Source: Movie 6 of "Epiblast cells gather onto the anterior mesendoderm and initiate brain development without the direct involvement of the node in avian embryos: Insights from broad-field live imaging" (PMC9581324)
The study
The authors culture early chicken embryos outside the egg, sparsely label epiblast cells over a broad field, and film them for about 18 h to follow cell movements during early brain and head development, with or without grafts of tissue from other embryos.

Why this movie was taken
It is the companion to a recording with a grafted node. Here the graft is a piece of stage 5 anterior mesendoderm (AME), the tissue that extends forward from the node, isolated free of the node from a transgenic Japanese quail and placed lateral to the host node, underneath the epiblast of a stage 4 chicken host. Green: EGFP in sparsely labelled host epiblast cells (electroporated Supernova vectors). Magenta: mCherry in the grafted quail AME. Single panel; the embryo's orientation in the frame is not stated. One frame every 10 min, stage 4 to about stage 9; printed clock 0 to 17 h 30 min. Scale bar 250 µm.

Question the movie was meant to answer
How do the graft and the labelled host epiblast cells, near it and elsewhere, behave over time when AME is grafted without the node?

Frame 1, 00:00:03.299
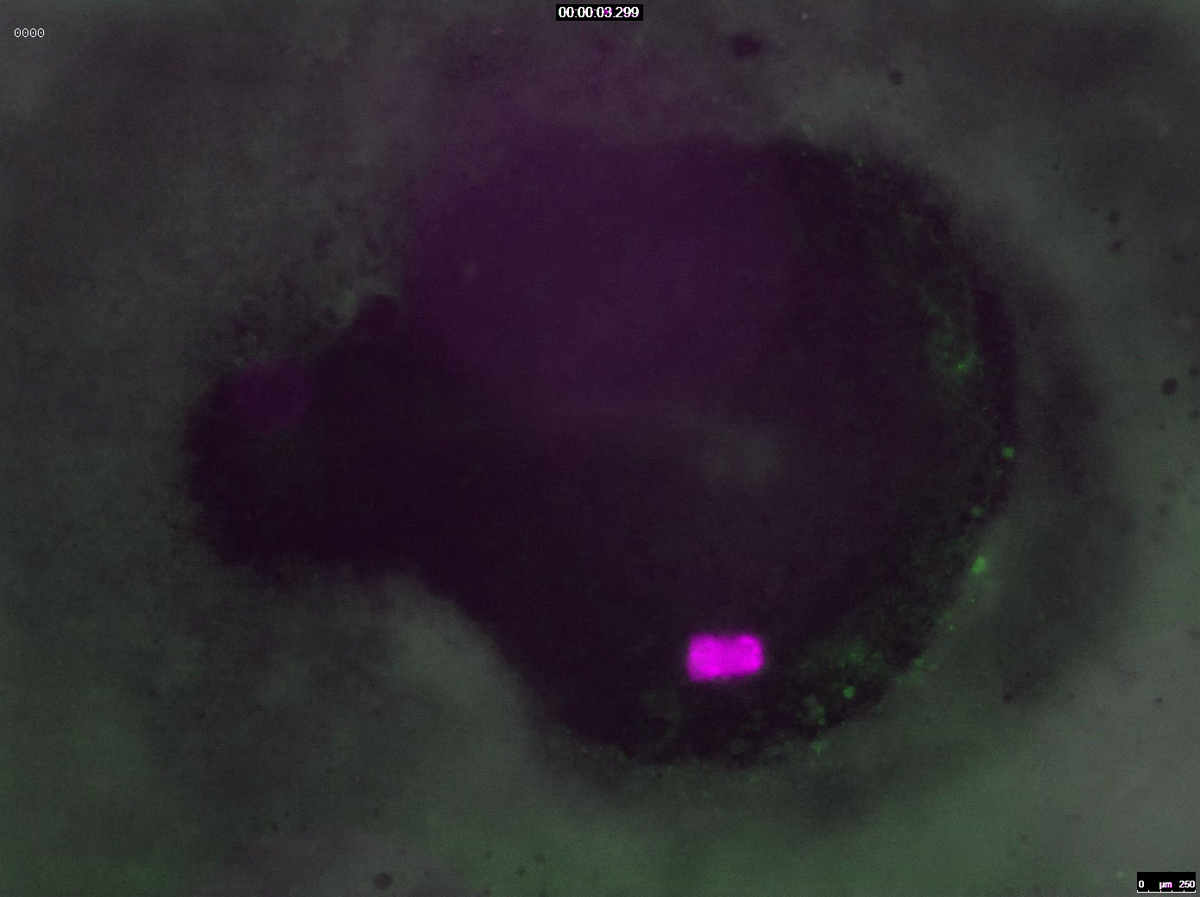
This is a stage 4 chick embryo, a two-layered sheet in which the epiblast supplies the ectoderm and ingresses through the primitive streak to form mesoderm and endoderm. Normally the node at the streak's tip sends out AME, future prechordal plate and anterior notochord, which advances beneath the midline epiblast. From other work, this tissue signals to the overlying neural plate, through Shh and BMP antagonists among others, and helps shape the forebrain. Grafting AME without a node asks whether it can advance by itself off the midline, and whether nearby epiblast cells change course compared with those elsewhere.

The embryo is still before head formation: the area pellucida is a pear-shaped clearing within yolk-rich area opaca, with no visible neural fold or somite. A faint streak runs along its long axis and ends in a paler, node-like spot, so the broad end beyond that spot is anterior. The mCherry-labelled quail AME is a compact, sharp-edged block, roughly 350 µm long, lying at about the node's level and some 0.85 mm lateral to it, with no visible dispersal. EGFP is barely detectable in the epiblast, probably because the electroporated reporter has not yet accumulated. The faint round bodies along the anterior rim are probably yolky cells, so host movements cannot yet be read.

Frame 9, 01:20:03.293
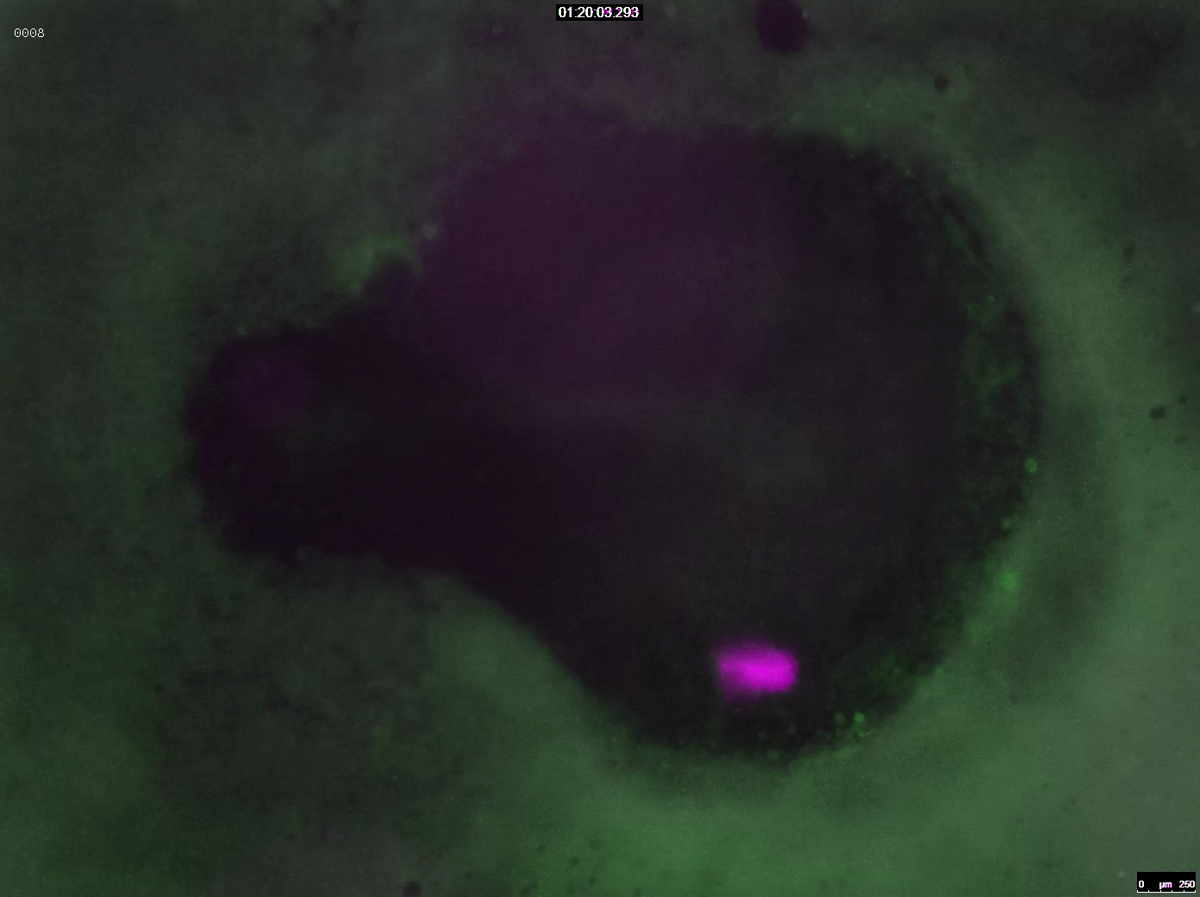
The AME is still a cohesive block after 80 min, with no convincing sign of migrating on its own. It shifts about 150 µm anteriorly, but rounded, probably yolky, cells at the anterior rim shift almost as far and keep nearly the same spacing from it, while the narrow posterior end stays put. The graft is therefore probably being carried as the area pellucida lengthens and spreads, with some whole-culture drift possible. Lateral rim cells beside it move more outward than forward, so the gap between them narrows slightly; tissue movement clearly differs by region.

The graft's posterior edge has become fainter and fuzzier, which could mean early loosening or attachment to host tissue, or only a tilt out of focus; no separate mCherry cells have left it. The faint streak and node-like spot are still visible medial to it. EGFP has not clearly appeared in the central epiblast, and the diffuse rise over area opaca is probably yolk background, so a host response near the graft cannot yet be judged.

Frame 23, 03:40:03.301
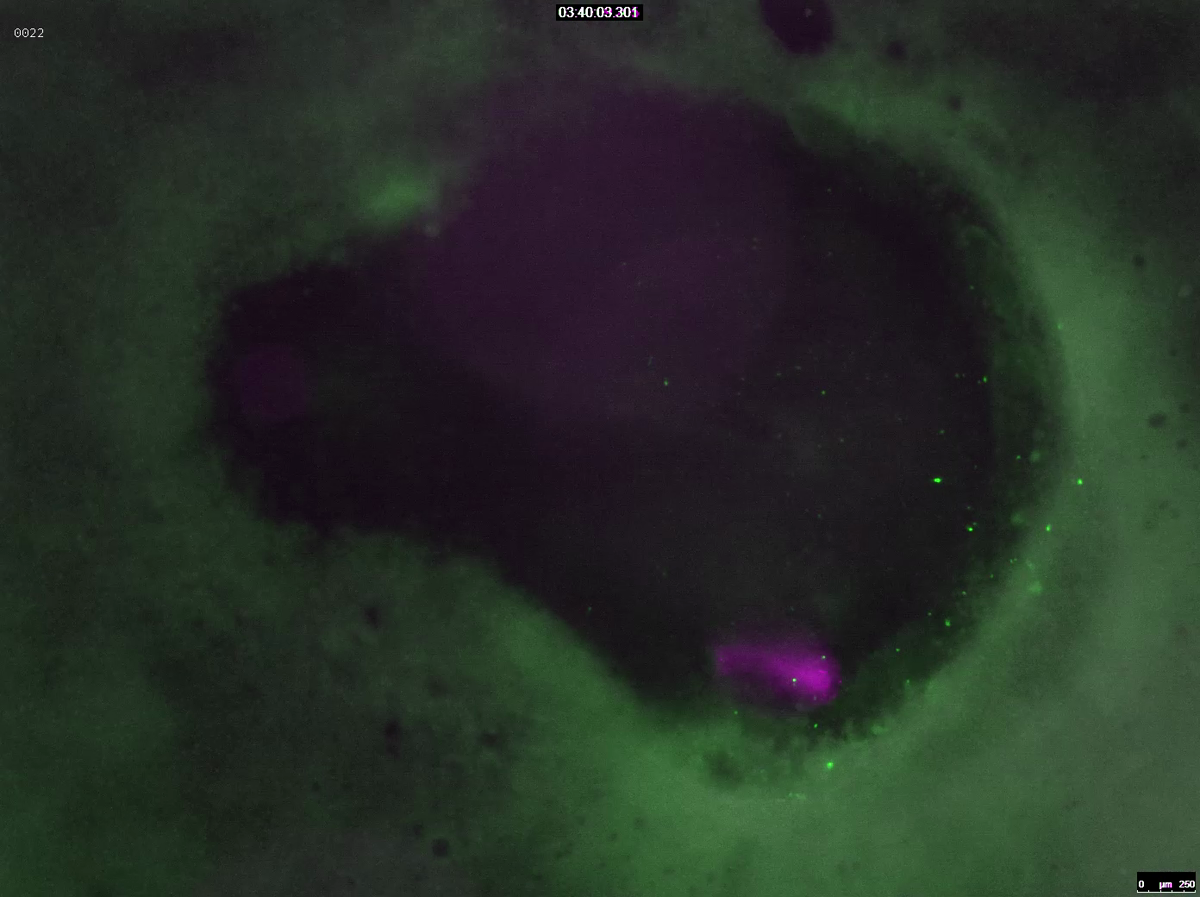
The grafted AME is now spreading, and mostly in one direction: its posterior edge holds nearly still while its anterior end advances about 170 µm, lengthening the graft from roughly 340 to 520 µm. Its mCherry dims and grades off behind a brighter, sharper front, as expected if the block flattens and its cells rearrange while staying connected, although focus or bleaching may contribute. Isolated AME grafts in other embryos likewise elongated anteriorly, from about 280 to 510 µm (PMC9017232).

EGFP has accumulated enough to show sparse epiblast cells as sharp points, first near the anterior rim and the graft, then more centrally. These give a reference: since about 2.5 h the graft's front has moved roughly 75 µm, about twice as far as an EGFP cell above it, while a cell farther anterior barely moved. This weakens the earlier view of purely passive carriage and suggests some AME migration without a node, though host stretching remains possible. The epiblast shows no clear convergence on the graft yet.

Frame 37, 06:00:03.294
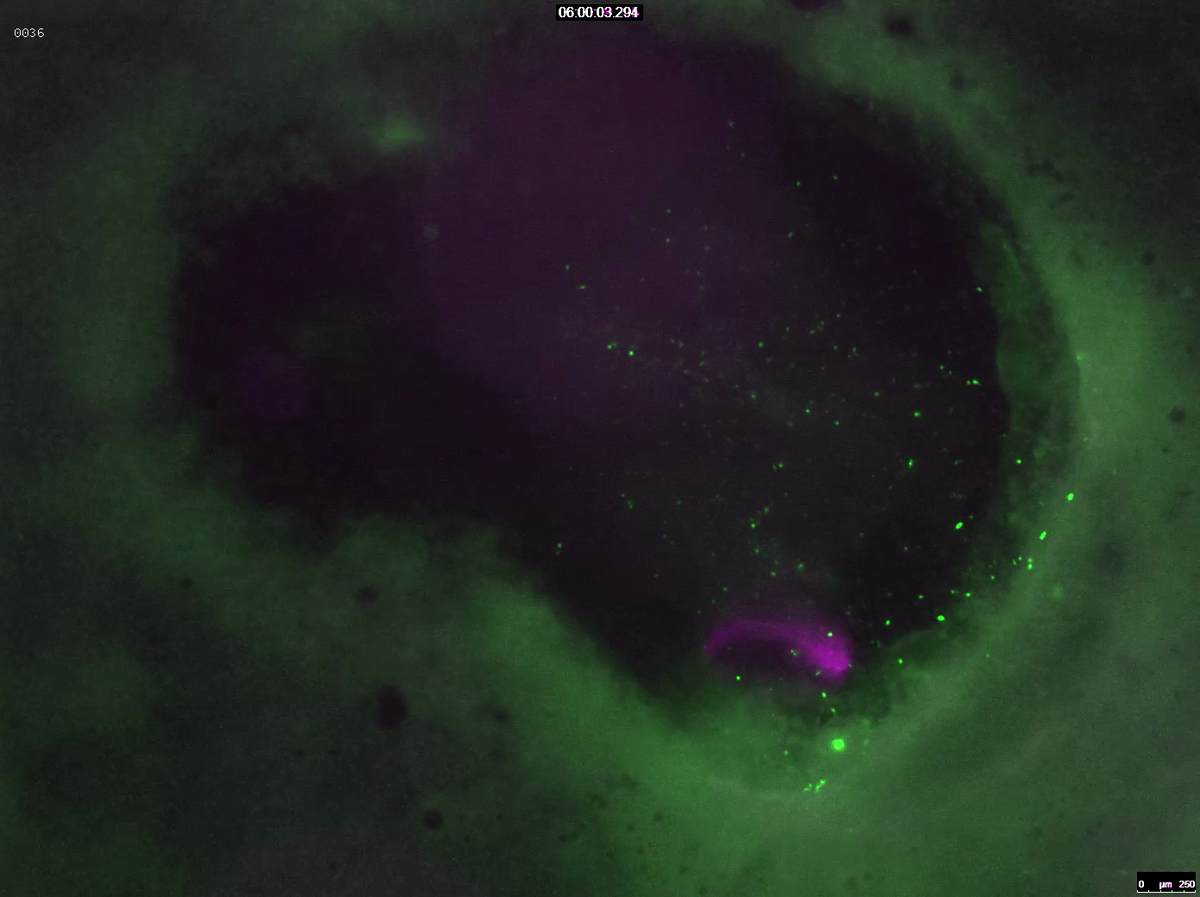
The grafted AME is still elongating, but its tip now advances more slowly. It has lengthened from roughly 520 to 600 µm into a thin, bowed strip, concave toward the nearby lateral rim, with mCherry still concentrated in its anterior end. Cells are probably rearranging along its length while staying attached, though tilting or folding of the sheet could add to the bow. Its tip gained only about 50 µm in 140 min, and its posterior end slid slightly backward. EGFP cells above the tip moved forward half as far or less, so stretching of the host sheet cannot explain all of it.

Many more epiblast cells now report EGFP, and on the graft's side they have begun converging on the host midline. Cells between graft and midline move about 120–160 µm toward it, roughly twice the shift of midline cells, while rim cells barely move, so this is not whole-embryo drift. The graft is carried medially about as far as the cells above it. The few labelled cells on the opposite side show no such shift yet; the two sides often start at different times (PMC9017232). Cells ahead of the AME come about 30–100 µm closer to its anterior end, partly because the tip grows toward them, so local convergence is only hinted at.

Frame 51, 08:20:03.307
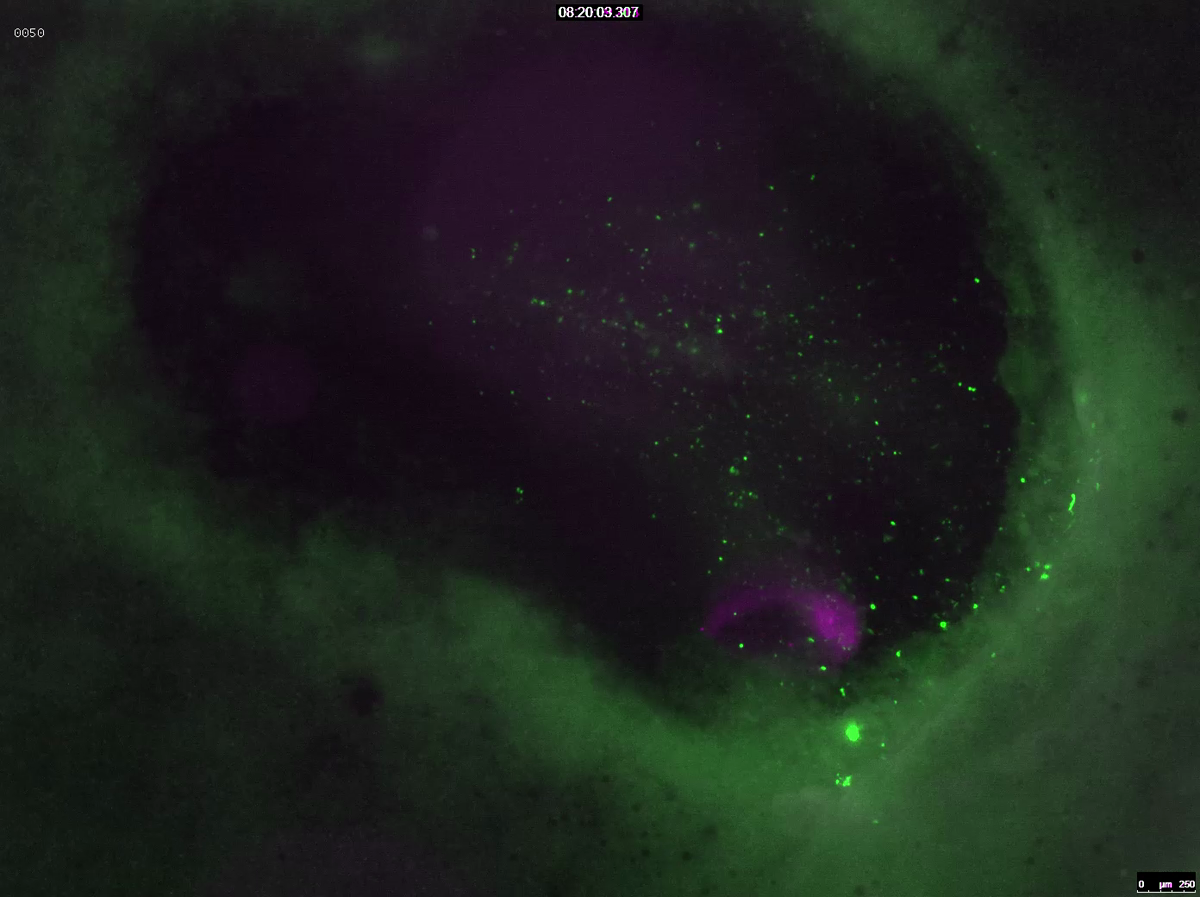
The host epiblast is now converging on its midline from both sides and extending posteriorly, carrying the grafted AME with it. EGFP cells on the graft's side and on the opposite side move toward each other, which drift alone cannot produce, while many anterior rim cells barely shift. A pair near the midline moves steadily about 375 µm posteriorly in 140 min, and labelled cells now line up along the axis. This probably reflects neural plate convergence and extension as the node and streak regress, although neither is clearly resolved here.

The graft's medial edge shifts about 140 µm toward the midline, with the EGFP cells around it, whereas its tip gains only about 30 µm anteriorly. This favours carriage over independent migration. The AME stays a curved strip of about 600 µm, with mCherry densest in a broad anterior end.

The epiblast near the graft is starting to behave differently from that farther away. Tracked cells ahead of the AME come about 30–90 µm closer to its anterior end, more than the tip's own advance explains, and cells beside its medial edge keep close to it, while cells farther medial leave for the host midline. This is a first, modest sign of a second gathering centre; in other AME-grafted embryos the nearby epiblast also converges on the graft while the host is still at stage 5 (PMC9017232).

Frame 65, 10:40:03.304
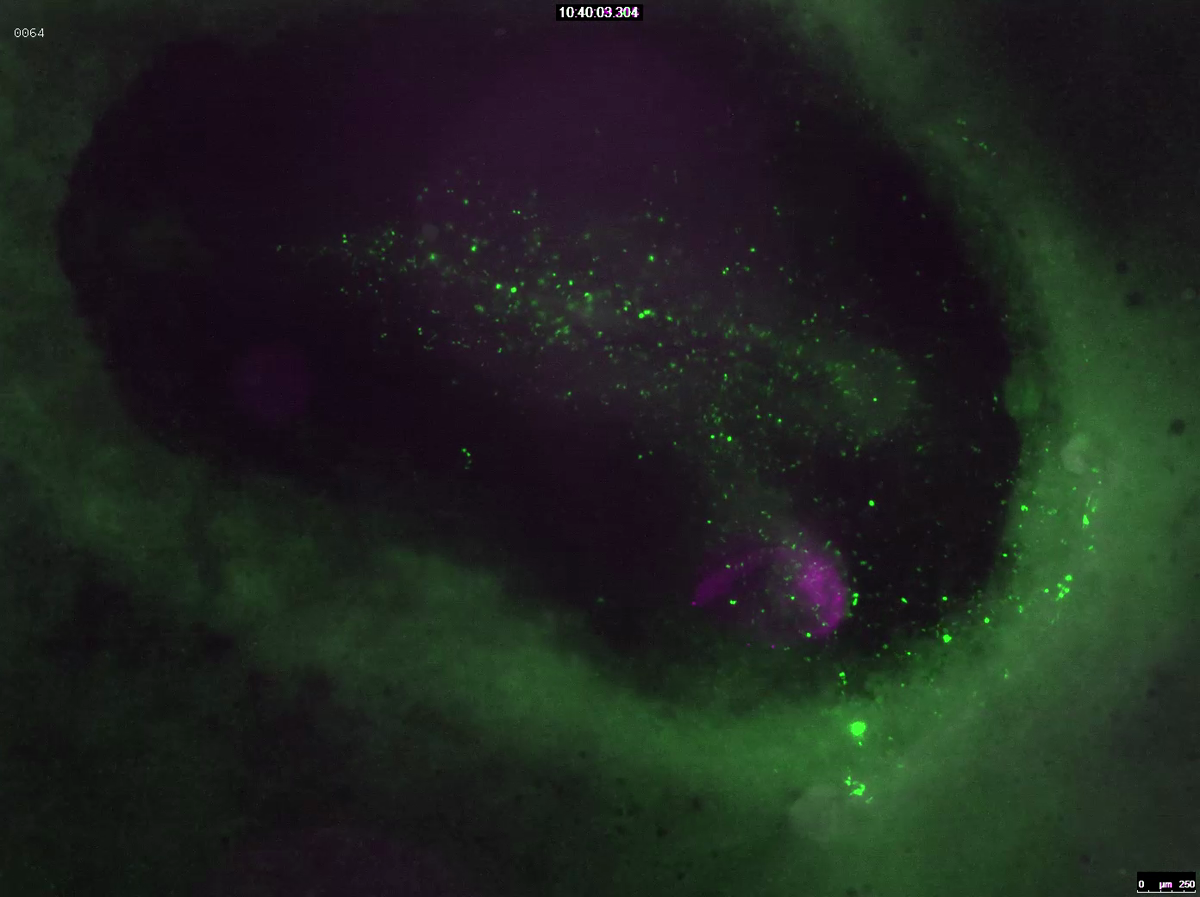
The host epiblast is condensing into a long axial band, as expected while the neural plate narrows and elongates. EGFP cells on both sides keep closing on the midline, the marked pair there moves another 570 µm or so posteriorly, faster than before (about 240 against 160 µm/h), and the area pellucida lengthens posteriorly. A rounded anterior end now caps the band, probably the forming anterior neural plate or head fold.

The grafted AME is still being drawn medially. Its medial edge shifts roughly 150 µm, like nearby EGFP cells, but its lateral part moves less, so the strip arches and widens. Its tip now retreats about 60 µm posteriorly, further evidence against independent forward migration.

EGFP cells now look denser over and around the graft, and a faint labelled bridge links it to the host band. Cells ahead of the AME keep approaching its anterior end, by some 50–100 µm, so epiblast is being added there. The sheet directly above the AME does not yet shrink, however, so much of the extra density is probably cells newly bright enough to see. A few cells that began along the inner border of the area opaca now lie at the AME's anterior and lateral margins; area opaca cells are known to join secondary brains over such grafts (PMC9017232).

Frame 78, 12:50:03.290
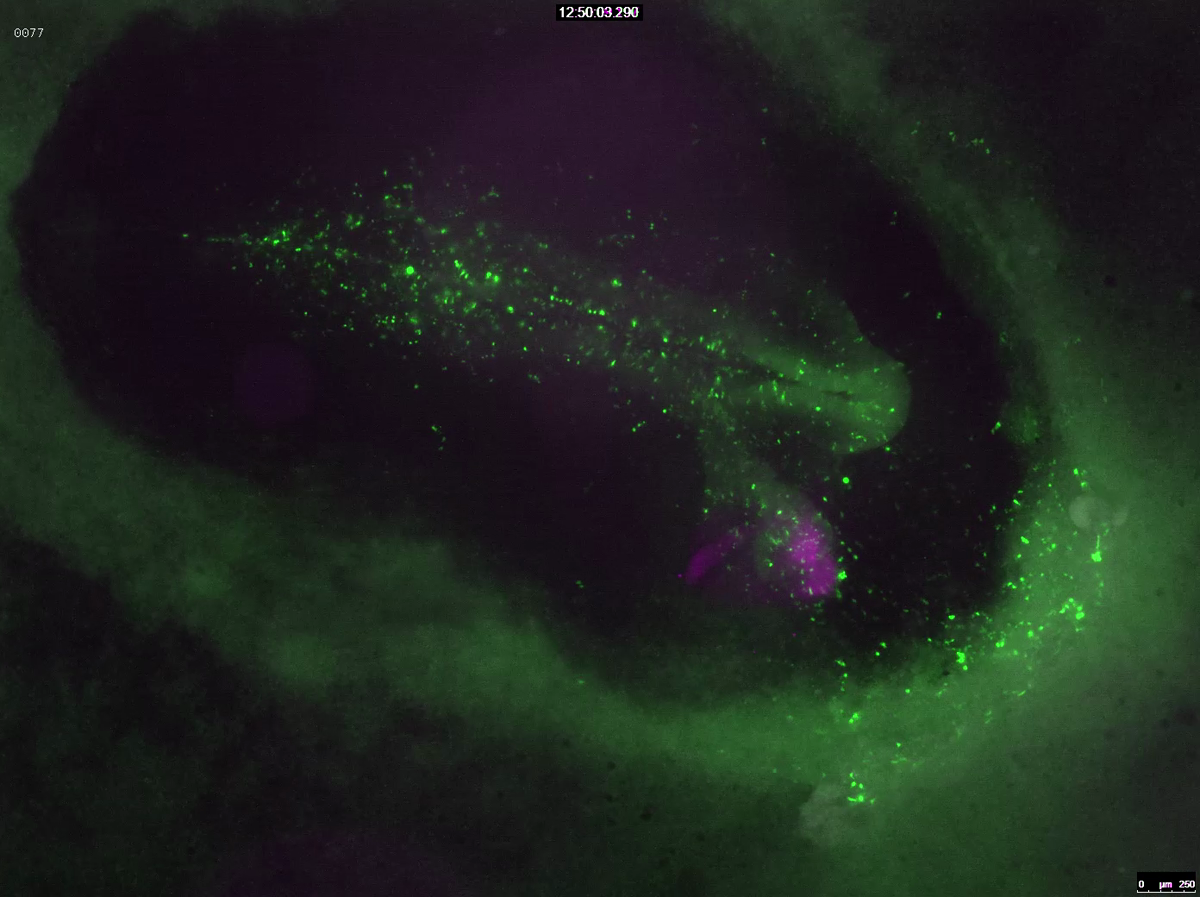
The host neural plate is now beginning to fold. Over this interval a narrow cleft appears along the midline of the rounded anterior end, flanked by denser EGFP tissue, most simply read as a neural groove between rising folds. The anterior end sharpens its outline, as a head fold would, but stays almost in place, so the axis lengthens posteriorly. Its tapered tail of EGFP cells, probably streak-associated, extends roughly 400 µm and the marked midline cells keep pace.

The AME shifts some 100–150 µm medially with neighbouring EGFP cells, still consistent with carriage. It stays one continuous piece but takes on two parts: a broad, bright anterior end and a slender posterior strip, linked by a faint middle. This resembles prechordal plate with anterior notochord behind it, which such grafts are reported to form (PMC9017232), though no marker shows it here. Above the anterior part, EGFP epiblast now forms a dense, rounded patch, joined to the host band by a better-defined bridge. Tracked cells ahead continue inward, and late in the interval the sheet around the patch shrinks by about 10%, so this is real gathering and not only brighter reporter. The patch may be neural plate-like, but without markers its identity is a guess, and host plate stretched around the graft remains possible.

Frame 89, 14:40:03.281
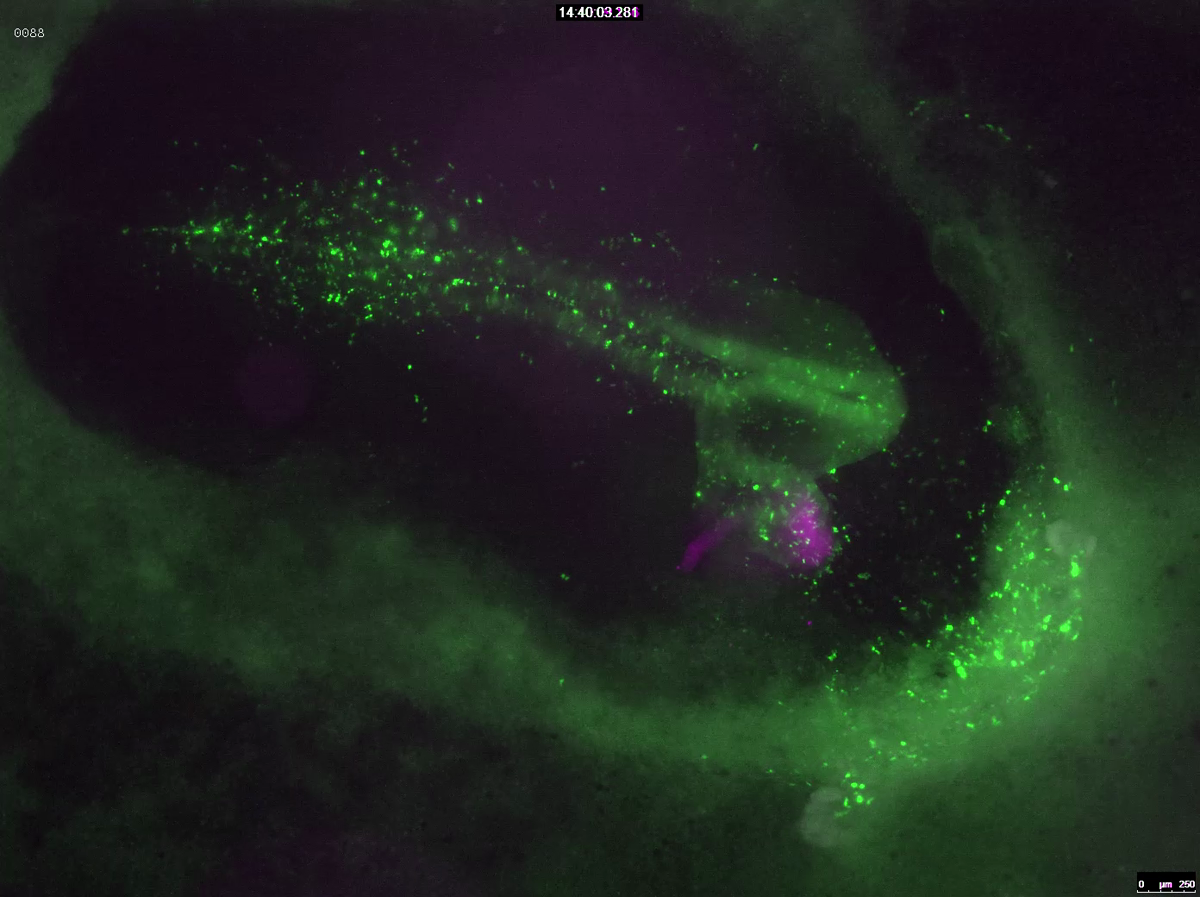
The host neural plate is folding and narrowing further: the EGFP-bearing ridges beside the groove become denser and extend farther back, while the trunk band thins behind them. The anterior end stays almost in place as the labelled tail extends posteriorly by about 250 µm, and cells in the posterior band move similarly, so elongation continues behind the head. Tube closure cannot be confirmed.

The epiblast over the AME now forms a better-defined, dome-edged patch, and its bridge to the host plate sharpens into a curved band. The patch is drawn toward the host head until their margins nearly touch, enclosing a sparsely labelled gap, probably head ectoderm; a bright cell formerly between them ends up at the junction. A darker lengthwise cleft now begins to divide the patch into two brighter bands, as a small groove between folds would. The anterior AME moves roughly 100 µm medially with the patch, its posterior strip less, and neither elongates independently. Several cells first seen 220–420 µm ahead of the AME have by now come to within about 150–180 µm of its centre, at the patch margin, and the sheet around it keeps contracting. This favours local neural plate-like organization by gathering, although stretched host plate remains possible and identity is untested. Most area opaca cells at the anterolateral rim do not join it.

